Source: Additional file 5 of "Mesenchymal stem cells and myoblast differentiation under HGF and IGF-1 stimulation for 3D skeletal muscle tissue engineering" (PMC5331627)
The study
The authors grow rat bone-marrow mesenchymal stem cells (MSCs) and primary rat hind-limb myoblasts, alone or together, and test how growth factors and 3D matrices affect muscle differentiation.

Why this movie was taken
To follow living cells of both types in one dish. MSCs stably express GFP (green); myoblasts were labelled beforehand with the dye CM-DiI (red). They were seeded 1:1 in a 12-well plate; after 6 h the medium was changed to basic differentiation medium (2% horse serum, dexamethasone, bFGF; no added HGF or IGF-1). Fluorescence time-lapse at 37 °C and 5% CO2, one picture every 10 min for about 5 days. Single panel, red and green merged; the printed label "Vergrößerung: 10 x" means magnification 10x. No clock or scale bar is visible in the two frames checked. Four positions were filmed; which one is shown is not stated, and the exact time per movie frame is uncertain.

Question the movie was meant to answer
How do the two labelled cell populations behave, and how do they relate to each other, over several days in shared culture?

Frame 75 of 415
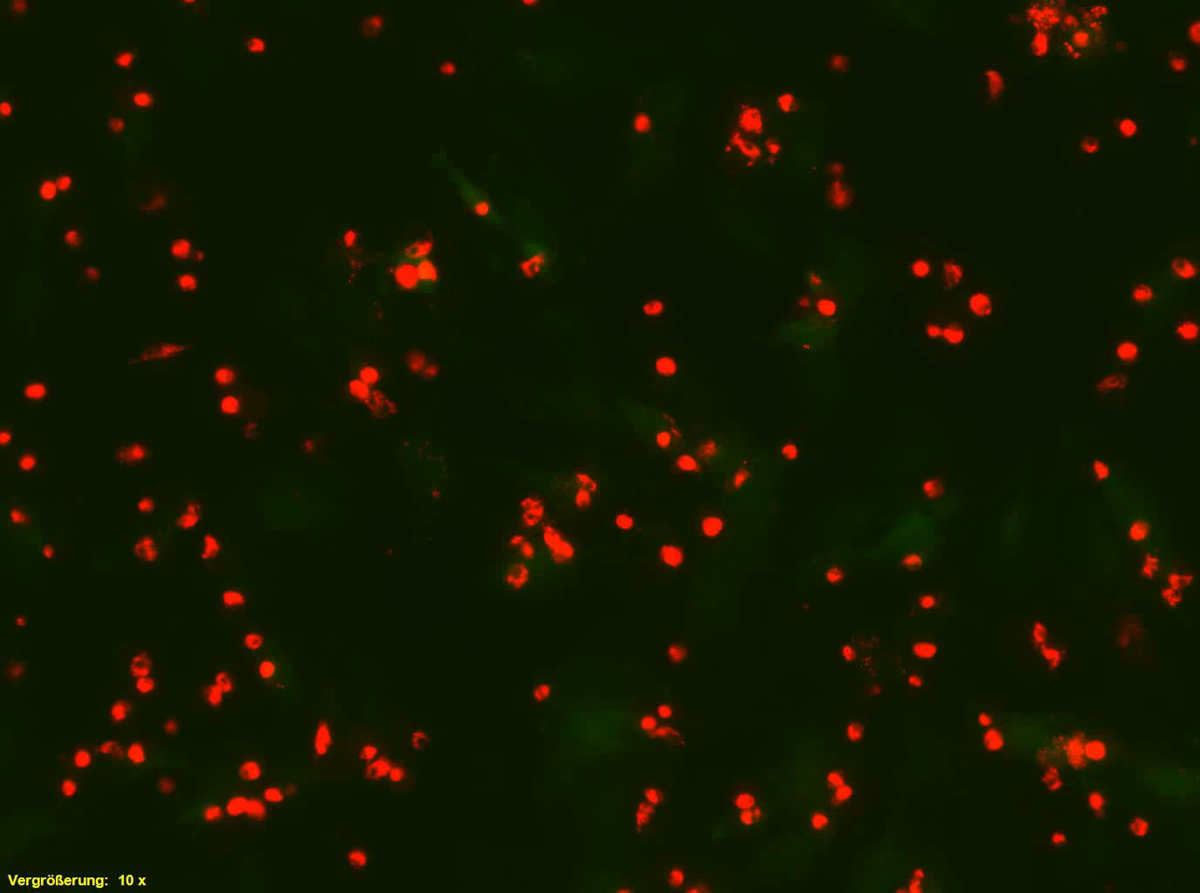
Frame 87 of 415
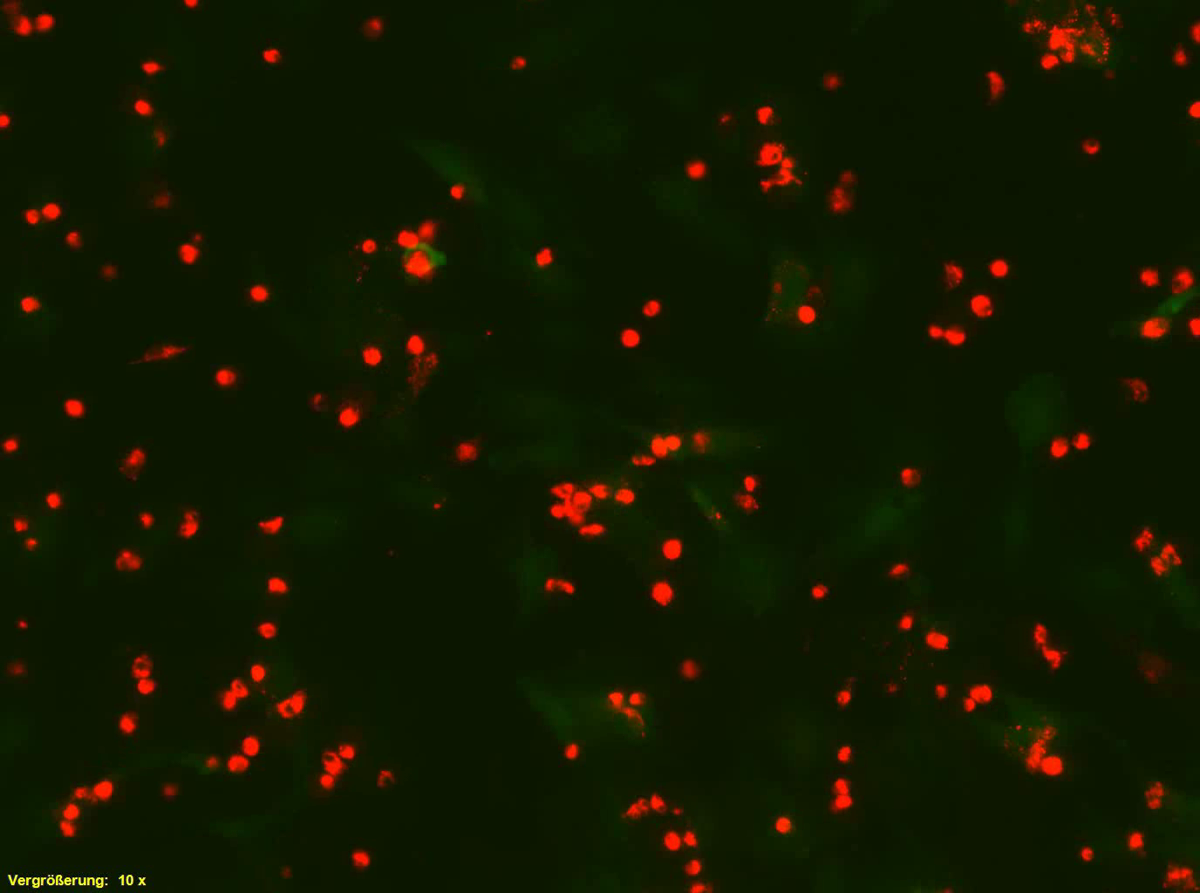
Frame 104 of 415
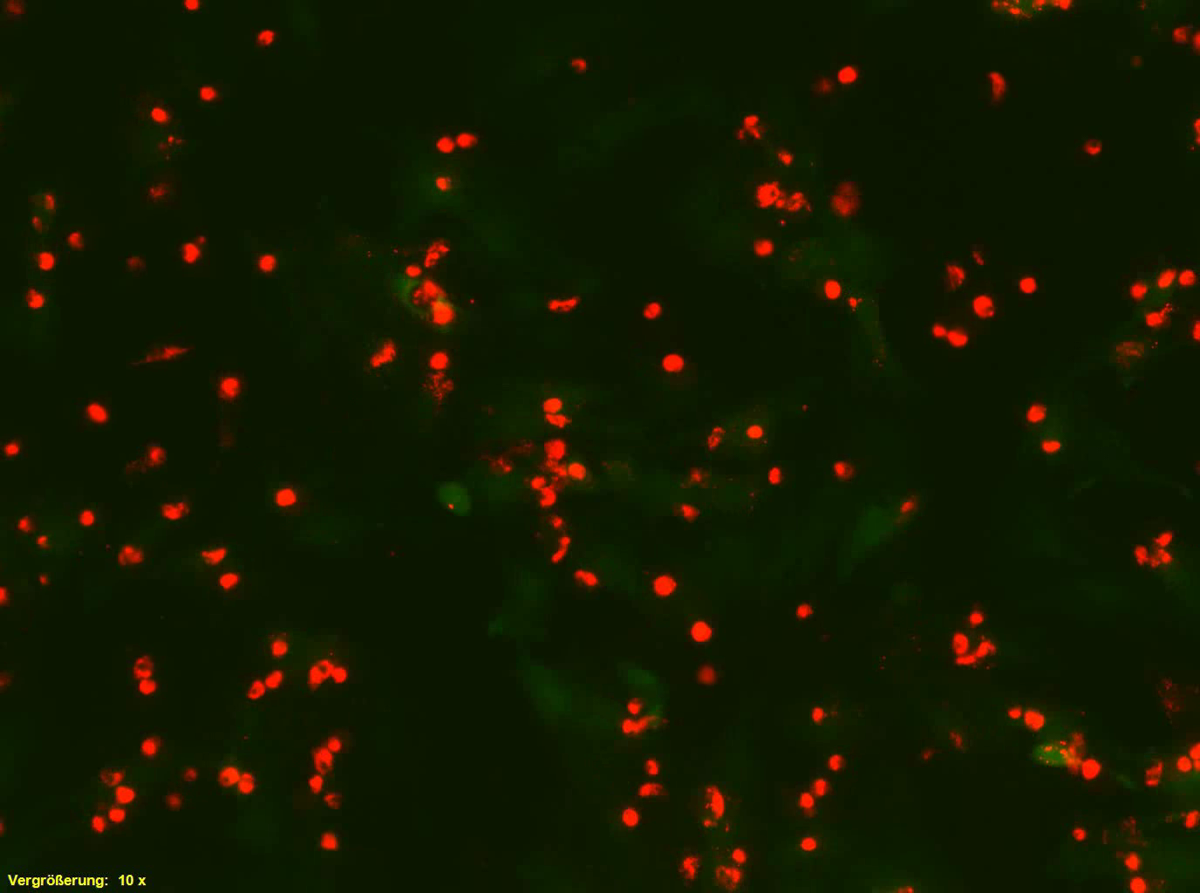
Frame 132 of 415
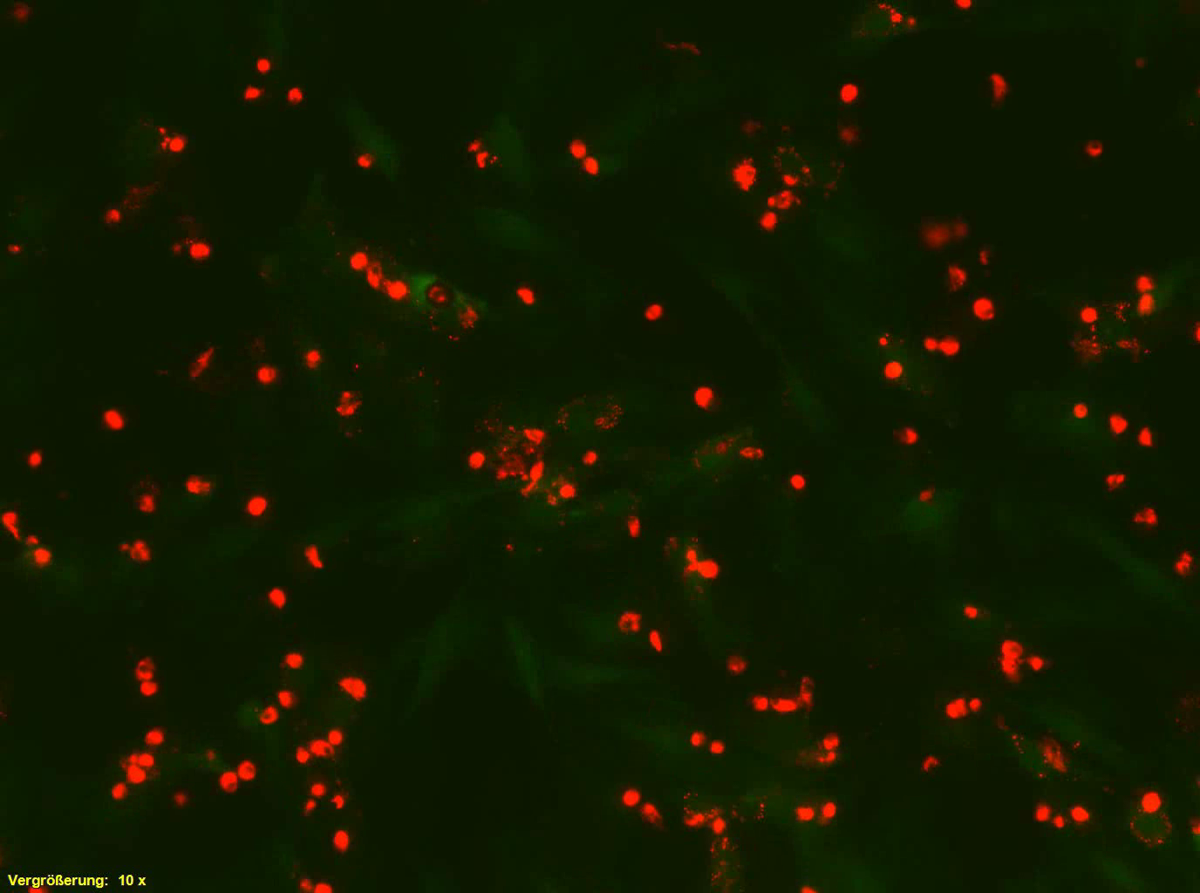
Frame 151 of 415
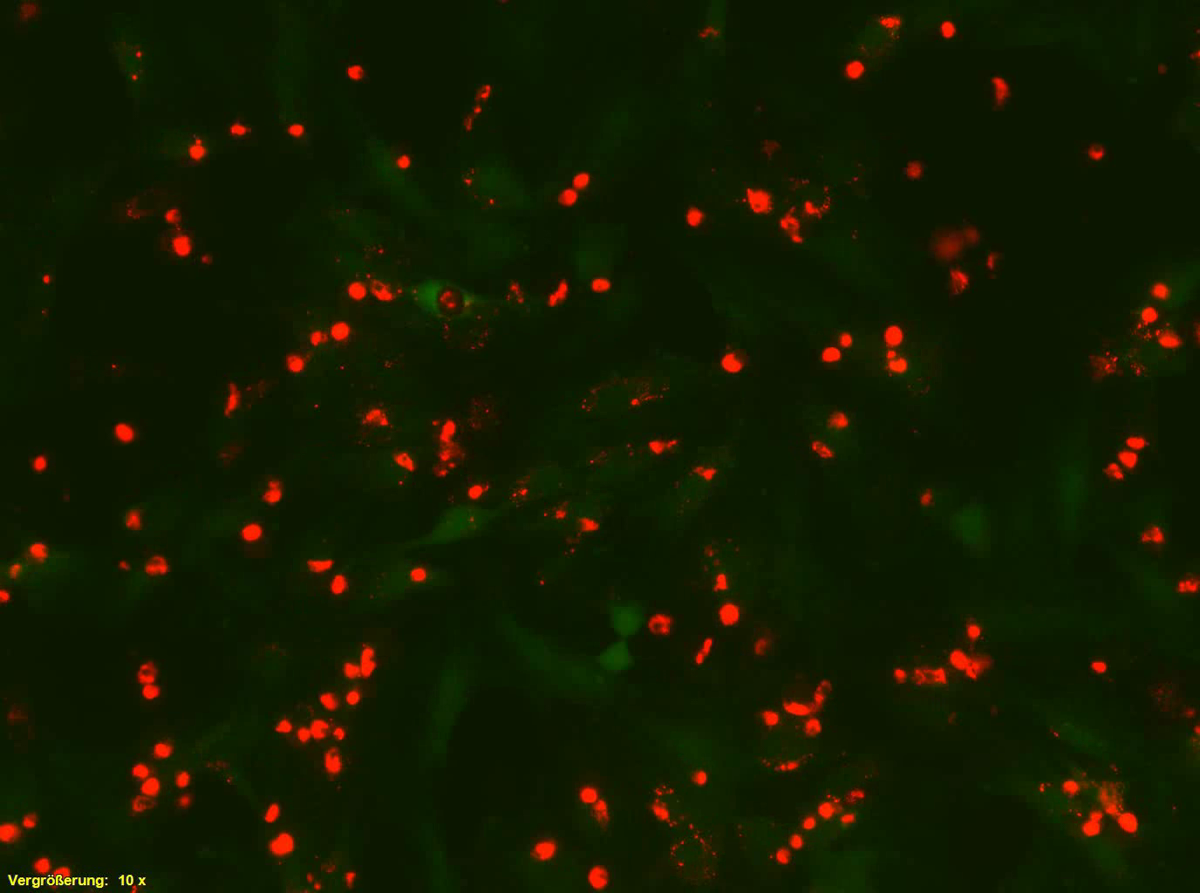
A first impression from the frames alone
An MSC holds a ringed myoblast-derived body for a long time, then the ring opens abruptly while the dye remains. A CM-DiI body sits in a gap in the GFP from about frame 80. From frames 104 to 186 it is bordered by a dark rim and moves and changes shape with its MSC, then within about four frames the rim opens and leaves a grainy patch whose dye falls only slightly (notes). Stable inclusion suggests engulfment or cell-in-cell entry; the late step resembles vacuole collapse, rupture or expulsion more than gradual digestion. One cell at this resolution cannot separate these.

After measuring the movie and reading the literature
Stem cell seems to swallow myoblast-derived body
In one cell of one movie, a green stem cell wraps around a red-labelled muscle-precursor cell or corpse, carries it for many frames in what looks like a fluid-filled compartment, and then the clear gap around it disappears between two successive pictures while most of the red dye stays with the stem cell.

First, what could not be tested: there are no z-sections, membrane, pH or viability markers and no other movie. Internal position and the cause of the late step are therefore inferred, from one cell.

In that cell the observation is real. At frames 70-72 a GFP-positive stem cell rounds up and becomes two cells. One daughter moves into a group of CM-DiI bodies, has GFP along one side of a body by 77-79, and closes a ring round it by 82-84. When the cell spreads, the body lies in a sharp hole in the GFP. The hole is larger than the body: the rim between them is dark in both colours in about 83% of directions at frames 130-160. The pair moves together and the body changes outline. I read this as a body in a fluid-filled vacuole.

The ending is more abrupt than first described. Frame 188 repeats 187, so the gap disappears in one real image step: the dark-rim fraction falls from 0.58 to 0.08, and the compact body becomes an irregular patch. Integrated red rises at that step, at least partly because nearby puncta merge. No keyframe or sizeable drift coincides with it; neighbours become about 10% sharper, not blurred.

The step was not isolated. From about 177 the lower GFP wall thins, puncta collect and red declines. Red falls again by 210 and the cell's green falls after 200. Gradual processing is therefore not excluded, and full dye retention is not shown. Expulsion is less likely but open: the body sits at the GFP margin at 189-200, yet the patch stays with the same cell for over 100 frames, with GFP on both sides at 214-245. Fluid loss, fission and rupture cannot be separated.

A search of the movie gave this one sustained case and none among 11 other inspected candidates.

The paper says only that the movie shows signs of cell fusion. For this cell fusion is unlikely, since GFP stays out of the body throughout the held phase. That does not disprove fusion elsewhere.

The kind of event is known. Stem cells host embryonic stem cells in large vacuoles, with degradation or release and punctate residue (PMC5101832); marrow stromal cells engulf neutrophils and show a void (PMC10349065); entotic tumour cells show comparable stages (PMC5624876); vacuole shrinkage and fission are described. What remains is a myoblast version with a one-step loss of the gap, seen once: of modest interest, chiefly as a caution against reading double label as fusion.

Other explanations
1. Expulsion or opening to the outside at 187-190 (about 20%). For: thin outer wall, body at the GFP margin, later fall in red. Against: patch stays with the same MSC to about frame 300, GFP on both sides at 214-245.
2. Vacuole rupture into cytosol versus fluid loss or fission: inseparable here. Abruptness fits rupture; the clumped dye and the persisting MSC fit either.
3. Body above or below the MSC in a dimple (about 12%). Against: closed ring, gap, co-movement; needs z-sections to exclude.
4. Cell-cell fusion, the authors' general reading of this movie (under 5% for this cell). Against: green stays at core level to the body edge through the held phase.
5. The hole is the MSC's own nucleus (under 5%). Against: a red cell-sized body is seen being wrapped from outside; free GFP usually enters the nucleus (established knowledge).
6. Focus, drift, splice or compression artefact (under 5%). Against: checks. For: neighbour gradient about 10% higher at 189-190.

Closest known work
Nearest: PMC5101832 (opened at passages): MSC-eGFP with mRFP embryonic stem cells; time-lapse separates fusion from entosis, inner cells in a large vacuole are degraded, divide or are released, and MSC-like cells keep punctate red. Same: host, two-colour design, vacuole, red residue. Differs: partner cell, sorted cells.
PMC10349065 (opened at passages): marrow stromal cells engulf end-stage neutrophils with a 'resulting void in the cytoplasm', confocal video and z-stack. Differs: cargo; passages read do not follow one vacuole to abrupt collapse.
PMC5624876 (opened at passages): entosis in A431/MCF7; 9 of 13 inner cells degraded, 4 exited; stages about 1, 7, 3, 3 and >24 h.
PMC7822940 (opened at passages): cites mTORC1-dependent redistribution and PIKfyve-dependent shrinkage of entotic vacuoles. PMC3842999 (fission paper) was not available.
PMC10669708 (abstract opening only): cancer cells whose vacuole persists, apparently empty, for hours after clearance.
Left as new: only the myoblast partner and the one-image-step loss of the gap, in 1 event; supplementary movies of these papers were not seen.

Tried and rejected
A first tracker jumped to neighbours when bodies touched (104-126) and near 189-200; those values were not used. Rim analysis merged bodies near frames 105-107 and 119-127, so those frames were not used. A first full-movie ring search printed nothing and was replaced by a faster one that found the known case; it also marks this cell after the collapse, so it is a search for red within green and not a rim test. Short candidate rings elsewhere were red bodies beside or over GFP cells, without a gap. A keyframe at the collapse was rejected; a focus change is unlikely. Searches 20, 31, 32 and 38 found no report of an MSC-myoblast vacuole collapse. I withdraw 'dye retained' as a general statement: it holds at the step, not over the next 20 frames.

